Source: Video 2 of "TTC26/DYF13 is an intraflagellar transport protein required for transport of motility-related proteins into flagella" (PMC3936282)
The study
The authors examine what TTC26, a conserved protein found in cilia, does in mouse cells, zebrafish embryos and the green alga Chlamydomonas. In zebrafish they lower TTC26 by injecting antisense morpholinos at the one- to two-cell stage.

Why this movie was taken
Kupffer's vesicle (KV) is a ciliated organ of the zebrafish embryo, needed for left-right asymmetry, whose motile cilia move the fluid inside it. To follow that fluid, 0.5 µm red fluorescent beads were microinjected into the KV of a live embryo at the 8-10-somite stage. This embryo received the ttc26 morpholino (label "ttc26-MO"); a separate movie shows a control embryo. Single panel, dorsal view, greyscale; bright spots are bead fluorescence, and the cilia themselves are not labelled. Widefield fluorescence, 40x objective, 5 frames per second (0.2 s apart) for 1 min; playback is 4x real speed. No scale bar or clock is shown.

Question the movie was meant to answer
How do beads in the KV fluid move when TTC26 is knocked down?

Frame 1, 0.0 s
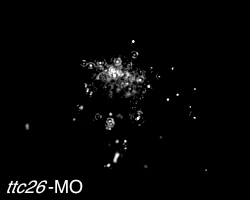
Kupffer's vesicle is a small, fluid-filled sac near the tail end of the zebrafish embryo, lined by epithelial cells that mostly carry a single motile cilium each. In normal embryos these cilia are tilted and rotate, with dynein motors bending their microtubule core, and together they drive a circular flow, counterclockwise in dorsal view. Cells around the vesicle respond to the stronger leftward flow, and Nodal signalling (southpaw) then becomes restricted to the left side, which guides the placement of heart and gut. TTC26 belongs to the intraflagellar transport machinery that carries components into cilia, so its loss could leave cilia too short, too few, or poorly supplied with motility proteins. Any of these would weaken the flow, and the beads test that output without showing which fault is responsible.

At this moment the injected beads are unevenly distributed, with many crowded into one dense mass and others scattered singly or in small groups. The ringed beads lie out of focus, so the beads occupy several depths. The vesicle wall is unlabelled, so some outlying beads may sit in neighbouring tissue. The crowding could mean poor mixing, but it could equally be clumping or beads stuck at the injection site. A single frame cannot reveal flow; the test is whether free beads now circulate, drift or merely jiggle.

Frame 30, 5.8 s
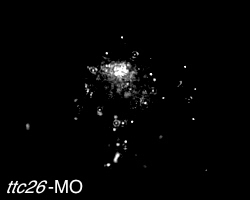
The fluid in this knockdown vesicle shows no organised circulation: over almost six seconds the free beads wander in short, irregular steps. One isolated bead at the edge reverses course before ending farther out, its neighbours back up or sidestep, and the bead at the anterior-most edge of the field's scatter drifts another way, so they share no direction of rotation. The small group below the dense mass separates, closes up and separates again without being carried off. Several beads stay fixed, probably stuck to the lining or lodged in tissue, so embryo drift does not explain the wandering.

Thermal jiggling probably accounts for most of this, since half-micrometre beads diffuse visibly in watery fluid. In normal embryos, ciliary flow would add a shared curved path. Its absence suggests that the cilia transfer little net force, though slow flow or local stirring could still hide within the jitter. The crowd shifts internally but is not swept away, consistent with poor mixing, although adhesion remains possible.

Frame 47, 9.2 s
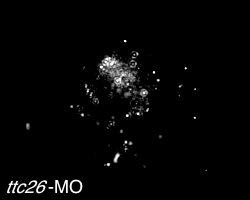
The knockdown vesicle still generates no circular flow, and its free beads spread apart as diffusion would carry them. The small group that had been opening and closing now disperses in both directions: some beads move toward one flank, and another moves out to the opposite flank and closer to the crowd before wavering. A bead on the first flank also drifts toward the crowd, so beads on opposite sides imply opposite senses of rotation, which a single vortex cannot produce. The anterior-most bead goes out and partly returns.

The crowd loosens from one bright core into two patches, while a bead at its margin drifts into it. This weakens the idea that the whole mass is glued to the lining, although beads at different depths overlap and may exaggerate the split. Fixed beads beside it hold position, so the tissue is not moving. Short one-way runs could reflect weak local ciliary stirring, but chance diffusion probably suffices; bead motion cannot show whether the cilia are short, sparse or beating poorly.

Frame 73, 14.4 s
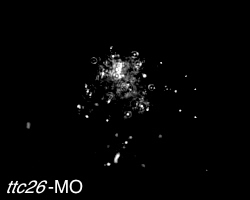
The knockdown vesicle still shows wandering rather than circulation, and its bead crowd does not disperse steadily. The two patches merge back into one bright core, so I would now read the earlier split as a temporary rearrangement of mostly mobile beads, or their overlap at different depths.

Two runs could hint at weak residual flow: the anterior-most bead moves sideways for about four seconds before stalling, and a bead posterior to the crowd travels the opposite way and then stops, both matching counterclockwise rotation. Other beads break that pattern. One beside the crowd moves out and then returns, a far-flank bead reverses twice, and a posterior bead joins its neighbours and then leaves in another direction. Some sharpen from rings into points, so they also move in depth.

Diffusion probably dominates, perhaps with slight local ciliary stirring. Neighbouring stuck beads stay put, which argues against tissue drift.

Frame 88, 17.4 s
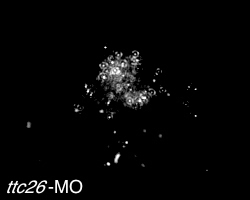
The knockdown vesicle still lacks a common circulation, and the hint of counterclockwise flow neither spreads nor quite disappears. The anterior-most bead wavers, then resumes its slow sideways drift, while a posterior bead travels the opposite way for the whole three seconds, so both fit that rotation. Three scattered beads on the flank, however, drift posteriorly, the clockwise sense, and a bead posterior to the crowd on the other flank also moves clockwise. A single vortex cannot carry all of them. A posterior neighbour of the persistent bead goes out and back, with little net sideways progress.

The shared drift of the three flank beads could be weak local ciliary stirring, but so few tracks cannot exclude chance diffusion. The crowd gains beads at its edges: an out-of-focus bead moves steadily inward from the posterior side and joins others in a second dense patch. Poor mixing therefore still lets individual beads move. Stuck beads beside the crowd hold position.

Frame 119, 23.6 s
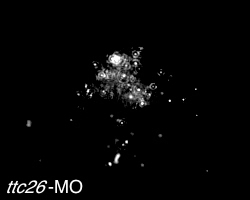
The knockdown vesicle still moves its beads without a shared rotation, and the earlier hints of counterclockwise flow weaken. The anterior-most bead stops drifting sideways and moves back to the crowd's margin. Two beads just posterior to the crowd do travel in the counterclockwise sense, but one farther back runs the opposite way. Most tellingly, two neighbouring beads on one flank part, one heading anteriorly and the other posteriorly. On the far flank, the shared posterior drift of the last interval does not persist; beads there reverse or move toward the crowd.

A ringed bead joins the crowd's posterior patch within about three seconds, while other beads gather into a bright anterior core, perhaps partly by overlapping at different depths. Mobile beads thus rearrange without being swept around. Diffusion with perhaps weak, local ciliary stirring would explain this, while the stationary beads beside the crowd again argue against embryo drift.

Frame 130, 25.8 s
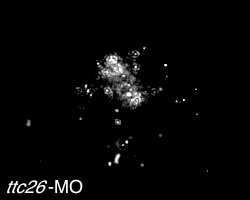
The knockdown vesicle still has no circulation carrying all its beads. A bead posterior to the crowd on one flank creeps toward the midline, another nearer the midline moves the same way and up toward the crowd, and a bead on the opposite flank runs anteriorly in the first second or so, then slows. All three fit counterclockwise rotation, so weak residual ciliary flow remains possible. Yet a ringed bead on that second flank slips posteriorly as its neighbour ends up more anterior, and farther out one bead moves outward while its partner goes out and returns. One vortex would not part such close neighbours, unless they lie at different depths; diffusion would.

The bright anterior core breaks up within about 0.4 s, which favours the earlier suspicion that it was beads overlapping in depth rather than a stuck clump. Its beads keep reshuffling locally without being swept off, so mobility is preserved while bulk mixing remains poor. Stuck beads still hold position.

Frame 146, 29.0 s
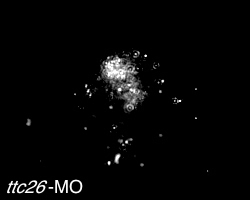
The knockdown vesicle still has no shared circulation, and the counterclockwise hints from the last interval mostly fail to persist. The posterior bead on one flank does keep working toward the midline, though it backs up at the end. The two beads posterior to the crowd near the midline, however, now move toward that bead, reversing the earlier sideways trend. On the opposite flank, a ringed bead climbs anteriorly while a neighbour slips posteriorly, so the two end up side by side. A single vortex would not bring them together unless they lay at different depths. Farther out, a pair closes, parts and closes again, which looks like diffusion.

The crowd's anterior clusters re-merge within about a second, while its posterior patch dims as a ringed bead reaches its edge and another bead apparently joins from the side. Beads therefore exchange locally without bulk transport. Slow one-way drifts leave room for weak ciliary stirring, but stuck beads again rule out tissue movement.

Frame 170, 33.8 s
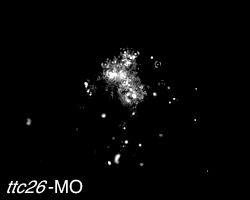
The knockdown vesicle again scatters its beads rather than circulating them. On one flank, two neighbours close up, touch for about a second, then separate, one heading toward the crowd and posteriorly, the other outward; a pair farther out parts and closes again. In the posterior group, one bead leaves in the counterclockwise sense within about 1.5 s and then stalls, while a dimmer companion moves the opposite way.

Two other beads, one leaving the crowd's side posteriorly and one crossing near the midline, fit counterclockwise flow, but the posterior flank bead that had been working toward the midline now backs away, weakening that earlier hint. Another bead on the same flank runs anteriorly before reaching the stationary beads, where it may or may not adhere.

The crowd spreads anteriorly as ringed beads gather at that edge, while its posterior patch brightens. Diffusion at several depths, with at most weak ciliary stirring, probably explains these changes.

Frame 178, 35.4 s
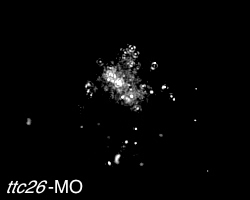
The knockdown vesicle still moves neighbouring beads in conflicting directions. In the posterior group, the bead nearer the crowd wavers, then runs sideways in the counterclockwise sense, while the one behind it shifts the opposite way within about 0.6 s, stalls and edges partly back. One vortex would not drive them toward the same line unless they lay at different depths.

The bright bead posterior to the crowd on one flank, which had left the crowd's side, dims, elongates and resolves into two faint spots, one of which then fades, so it was probably two overlapping beads leaving focus. A dimmer bead farther out on that flank, the one that had backed away by 33.8 s, turns again and edges toward the midline. Across the vesicle, two anterior beads come together, while a close pair touches and rearranges without travelling far.

The crowd's bright core re-forms farther posteriorly within about 1.5 s, although the beads that can be followed in it share no drift, so overlap at different depths probably moved the brightness. Another bead enters its posterior margin. Diffusion probably dominates this exchange; weak ciliary stirring remains possible. Stationary posterior beads again exclude appreciable embryo drift.

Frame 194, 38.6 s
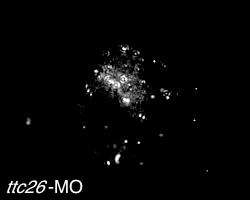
The knockdown vesicle still fails to impose a common direction: two beads just posterior to the crowd approach each other head-on. One leaves the crowd's edge while the other runs anteriorly, mostly within about a second, and they end side by side. The bead running anteriorly is the one that had just run sideways in the counterclockwise sense, so that run did not continue round the vesicle. Its posterior neighbour shuttles out, back and out again with little net progress, so neither carries the hint of circulation further.

A bead beside the stationary trio on one flank moves anteriorly, and a nearby ringed bead does the same, both in the clockwise sense. If the first is the one seen arriving at 33.8 s, it did not adhere. On the opposite flank, an outer pair parts, one bead heading outward and the other inward to its neighbours.

The crowd's bright core resolves into separate ringed beads, again pointing to overlap in depth rather than a glued clump. Diffusion remains the likeliest driver, with weak local ciliary stirring possible; stuck posterior beads hold position.

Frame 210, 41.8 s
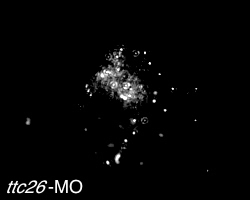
The knockdown vesicle still disperses neighbouring beads rather than sweeping them together. On the flank beside the crowd, a group of three fans out over the whole interval: a dim bead moves inward toward the crowd, another outward, and the third steadily posteriorly, in the clockwise sense. Differences in depth could separate them under flow, but three divergent paths fit diffusion better.

The two beads that had met posterior to the crowd touch for about a second, then part, so they did not stick. One later shifts toward the midline while the other defocuses into rings. The posterior bead that had been shuttling in the counterclockwise sense now reverses and moves toward the crowd. One anterior bead does drift counterclockwise, but its outer neighbour heads posteriorly.

The crowd's anterior beads form a loose column as a bead at its edge is drawn in, again local exchange without bulk transport. Weak ciliary stirring remains possible; the stationary beads exclude tissue drift.

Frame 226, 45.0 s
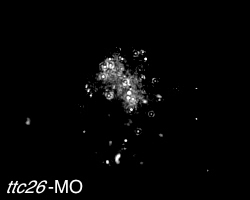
The knockdown vesicle still moves beads by local wandering, although several tracks now again fit weak counterclockwise flow. On the flank beside the crowd, the bead that had drifted steadily posteriorly turns back anteriorly and meets a neighbour by about 44 s; farther anterior, another bead moves forward, and a ringed bead posterior to the crowd slips outward and anteriorly. Two others on that same flank go the opposite way: one slides posteriorly into the crowd's edge, and one defocuses into rings as it shifts posteriorly. A single vortex would carry them together unless they lay at different depths.

Posteriorly, one bead wavers, then runs anteriorly to the crowd's margin after about 43.4 s, while its neighbour goes out and partly returns. The crowd's anterior column breaks up, and a ringed bead emerges at its posterior edge, so beads leave and join without bulk sweeping. Diffusion probably dominates, with slight ciliary stirring possible; the stationary beads still exclude tissue drift.

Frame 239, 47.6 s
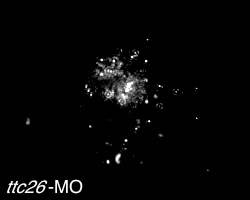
The knockdown vesicle still pulls beads in opposing directions, so it shows no common rotation. The crowd's posterior tip draws anteriorly and inward over about two seconds, in the clockwise sense, while an isolated bead farther posterior on the opposite flank barely moves until about 46.8 s, then steps toward the midline, the counterclockwise sense. On the flank beside the crowd, one ringed bead sharpens to a point and probably slips posteriorly, while another settles nearby, though the two pass close enough that their identities could be swapped. At the anterior edge, a bead jumps outward by 45.8 s and then slows, leaving its neighbours behind; a circular flow would not do that.

The crowd parts again into anterior and posterior patches, and ringed beads overlap into a bright posterior core, repeating the earlier loosening and merging without bulk sweeping. Several beads also move in depth. Diffusion probably dominates, with weak local ciliary stirring still possible; stuck beads hold position, excluding tissue drift.

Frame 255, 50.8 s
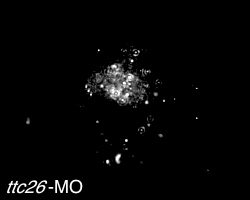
The knockdown vesicle again parts neighbouring beads rather than circulating them. On the flank beside the stationary trio, a bright bead at the crowd's edge holds still until about 49.2 s and then slips posteriorly, the counterclockwise sense, while a bead just anterior to it wavers and ends farther anterior. One vortex would not separate them so, unless they lie at different depths.

The isolated posterior bead does continue toward the midline for most of the interval, extending the step seen at 47.6 s and keeping weak residual flow possible. Yet on the opposite flank two beads beside the crowd make round trips, one in and back out, the other out and back, and a more anterior bead defocuses into rings while ending more posterior, the clockwise sense.

The crowd's two patches merge again as anterior beads move posteriorly, another reversible rearrangement without bulk sweeping. Diffusion probably dominates, with slight ciliary stirring possible; stuck beads still exclude tissue drift.

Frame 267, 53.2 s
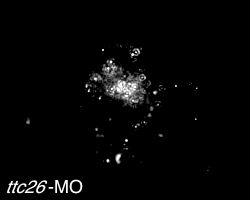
The knockdown vesicle still shows no shared circulation, although the crowd itself briefly drifts in a partly coordinated way. A ringed bead at the crowd's posterior edge works steadily sideways in the counterclockwise sense and another nearby probably follows, so weak local ciliary flow remains possible. However, a ringed bead farther posterior turns the opposite way after about 51.6 s. On that same flank, one bead climbs anteriorly as a neighbour moves inward and posteriorly before partly returning. Two more pass each other, one going anteriorly while the ringed one slips posteriorly. Such mixed paths fit diffusion at several depths better than one vortex.

One of the stationary trio comes loose: its posterior member, fixed since the start of the movie, leaves its place just after 51.0 s and moves steadily inward and posteriorly. It was probably adhering to the lining or to a cilium and then released, since a free bead would have wandered off within seconds. The other two stay fixed, as do the posterior stuck beads, so tissue drift remains excluded. The crowd again loosens into an anterior patch and a brighter posterior core without being swept away.

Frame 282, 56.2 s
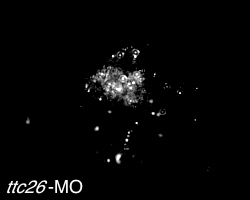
The knockdown vesicle now moves several beads in the clockwise sense, opposite to the earlier hints. At the anterior edge, a bright bead and a ringed one leaving the crowd both shift sideways that way, the ringed one pausing and doubling back slightly. Posterior to the crowd, two beads edge toward the midline, and on that flank one bead slides posteriorly until about 54.8 s while a ringed neighbour moves outward and posteriorly, then partly returns. On the opposite flank, a bead runs anteriorly until about 54.8 s, then stalls.

Other beads oppose this: one on the first flank climbs anteriorly beside those going posteriorly, and another moves outward. A preferred sense that changes between intervals argues against one steady vortex; chance diffusion, or weak, unsteady ciliary stirring, would fit better.

The crowd's anterior patch folds back into the main mass without being swept off. The loosely held bead beside the stationary pair only wobbles, while stuck beads still exclude tissue drift.

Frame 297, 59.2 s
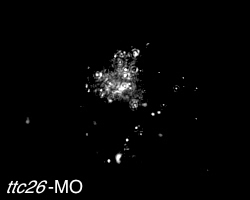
The knockdown vesicle ends the minute without a shared circulation, still parting and pairing its beads at random. A bright spot on one flank posterior to the crowd breaks up within about 0.4 s into separate beads that had overlapped, two clear and one dim; the clearest then heads outward and posteriorly, while a dimmer one ends farther anterior. Nearer the midline, the bead that had run anteriorly and stalled starts again and reaches the crowd's edge by about 58.2 s. On the opposite flank, a pair touches and parts twice. A bead beside them moves toward the crowd, mainly after 58.2 s, in the clockwise sense, while one farther out runs anteriorly, the counterclockwise sense.

Ringed beads extend the crowd anteriorly after about 57.6 s, yet nothing sweeps it away, and stuck posterior beads hold still. Across the movie, diffusion with at most weak, unsteady ciliary stirring fits best. Such fluid would probably give the lining little consistent left-right cue, although the beads cannot reveal which ciliary defect is responsible.

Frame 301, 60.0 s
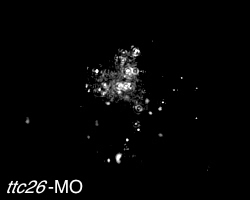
The knockdown vesicle is still shuffling beads locally in this last 0.8 s, with no shared rotation. On the flank posterior to the crowd, a ringed bead at the crowd's edge slips outward and posteriorly, mainly between 59.4 and 59.8 s, while its dim neighbour edges outward and then anteriorly. Just beyond them a close pair parts, one bead heading toward the midline and the other anteriorly. Two beads farther posterior do shift toward the crowd together, so a little local ciliary stirring remains possible, but the anterior-most bead moves outward in the clockwise sense, against the anterior-going flank beads.

A flank bead sharpens from a ring to a point, so motion in depth continues too. The stuck beads hold position, excluding tissue drift. Diffusion remains the likeliest main driver: over the minute the isolated beads' mean squared displacement grows almost in proportion to time between 0.2 and 2 s, as in a random walk. Without a scale bar the exact thermal rate stays uncertain. What the movie does show is that this vesicle's cilia never establish a sustained vortex.

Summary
Kupffer's vesicle normally turns the rotation of tilted cilia into circular fluid flow, and the lining reads the stronger leftward flow as a left-right cue. With TTC26 knocked down, this vesicle never developed a sustained circulation. Free beads wandered and reversed; brief hints of counterclockwise drift (about 14-18, 26 and 45-51 s) came with opposing tracks and no net rotation, and at 53-56 s outer beads drifted clockwise instead. Averaged over the minute, isolated beads had no net rotation, whereas beads in the companion control movie circled counterclockwise. Close neighbours repeatedly parted (23.6, 41.8, 59.2 s), and mean squared displacement grew almost in proportion to time, as in a random walk. Diffusion at several depths, perhaps with weak, unsteady ciliary stirring, probably explains most movement. The bead crowd split, merged and exchanged beads; it broadened, and its centre shifted posteriorly by about a tenth of the vesicle's length, but it was never swept around. Lodged beads held position within each interval, although over the minute some posterior ones crept anteriorly while others barely moved. Such fluid would probably give the lining little consistent cue.

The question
The beads in this knockdown vesicle move locally, in irregular and often opposing steps, without a persistent shared rotation. The movie answers this clearly at the level of flow pattern: 0-5.8 s shows the lack of circulation, 23.6 and 41.8 s show neighbours diverging, and comparing 0.0, 35.4 and 60.0 s shows that the crowd is rearranged but never swept around. Any steady rotation is small, below about a tenth of the control's apparent rate if both movies share one scale, but local stirring could still hide among jitter, depth changes and swapped identities. One knockdown and one control embryo cannot establish that TTC26 loss causes this. The beads also cannot say what is wrong with the cilia; the caption of a companion high-speed movie reports that knockdown cilia still rotate, more slowly (17.7 against 29.4 Hz) and sometimes abnormally, which would favour weak rather than absent driving.

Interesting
1. The crowd stays largely anterior for 60 s although its beads move. At the rate isolated beads wander, diffusion alone should spread a cloud by about a sixth of the vesicle's length along each axis in that time, so slow loosening is expected, and the crowd did broaden and move toward the middle. It seems to have spread less than that, so local trapping flow, reversible clumping, a more viscous region or a narrow space may help hold it. Confidence is high for the persistence, low for any cause beyond slow diffusion, because overlap in depth blurs the crowd's size. Calibrated three-dimensional tracking with the lining and cilia labelled, repeated with cilia paralysed, would separate these.

2. One member of the trio beside the crowd held position until about 51 s, as still as its two fixed neighbours, then left its place and moved inward. It may have been weakly tethered to a cilium or the apical surface, then released. Confidence is high for departure, low for what tethered it. Imaging coated beads with labelled cilia would test it.

3. Several posterior spots, one far out on the left flank, creep anteriorly over the minute, two of them by about a twentieth of the vesicle's length, and the elongated posterior body bends, while spots on the right flank hardly move. Tissue deforming around the vesicle, or cells moving within it, may carry lodged beads or dye, though a deforming clump is possible. Confidence is high for movement, low for cell uptake. Membrane-labelled confocal imaging would show where they sit.

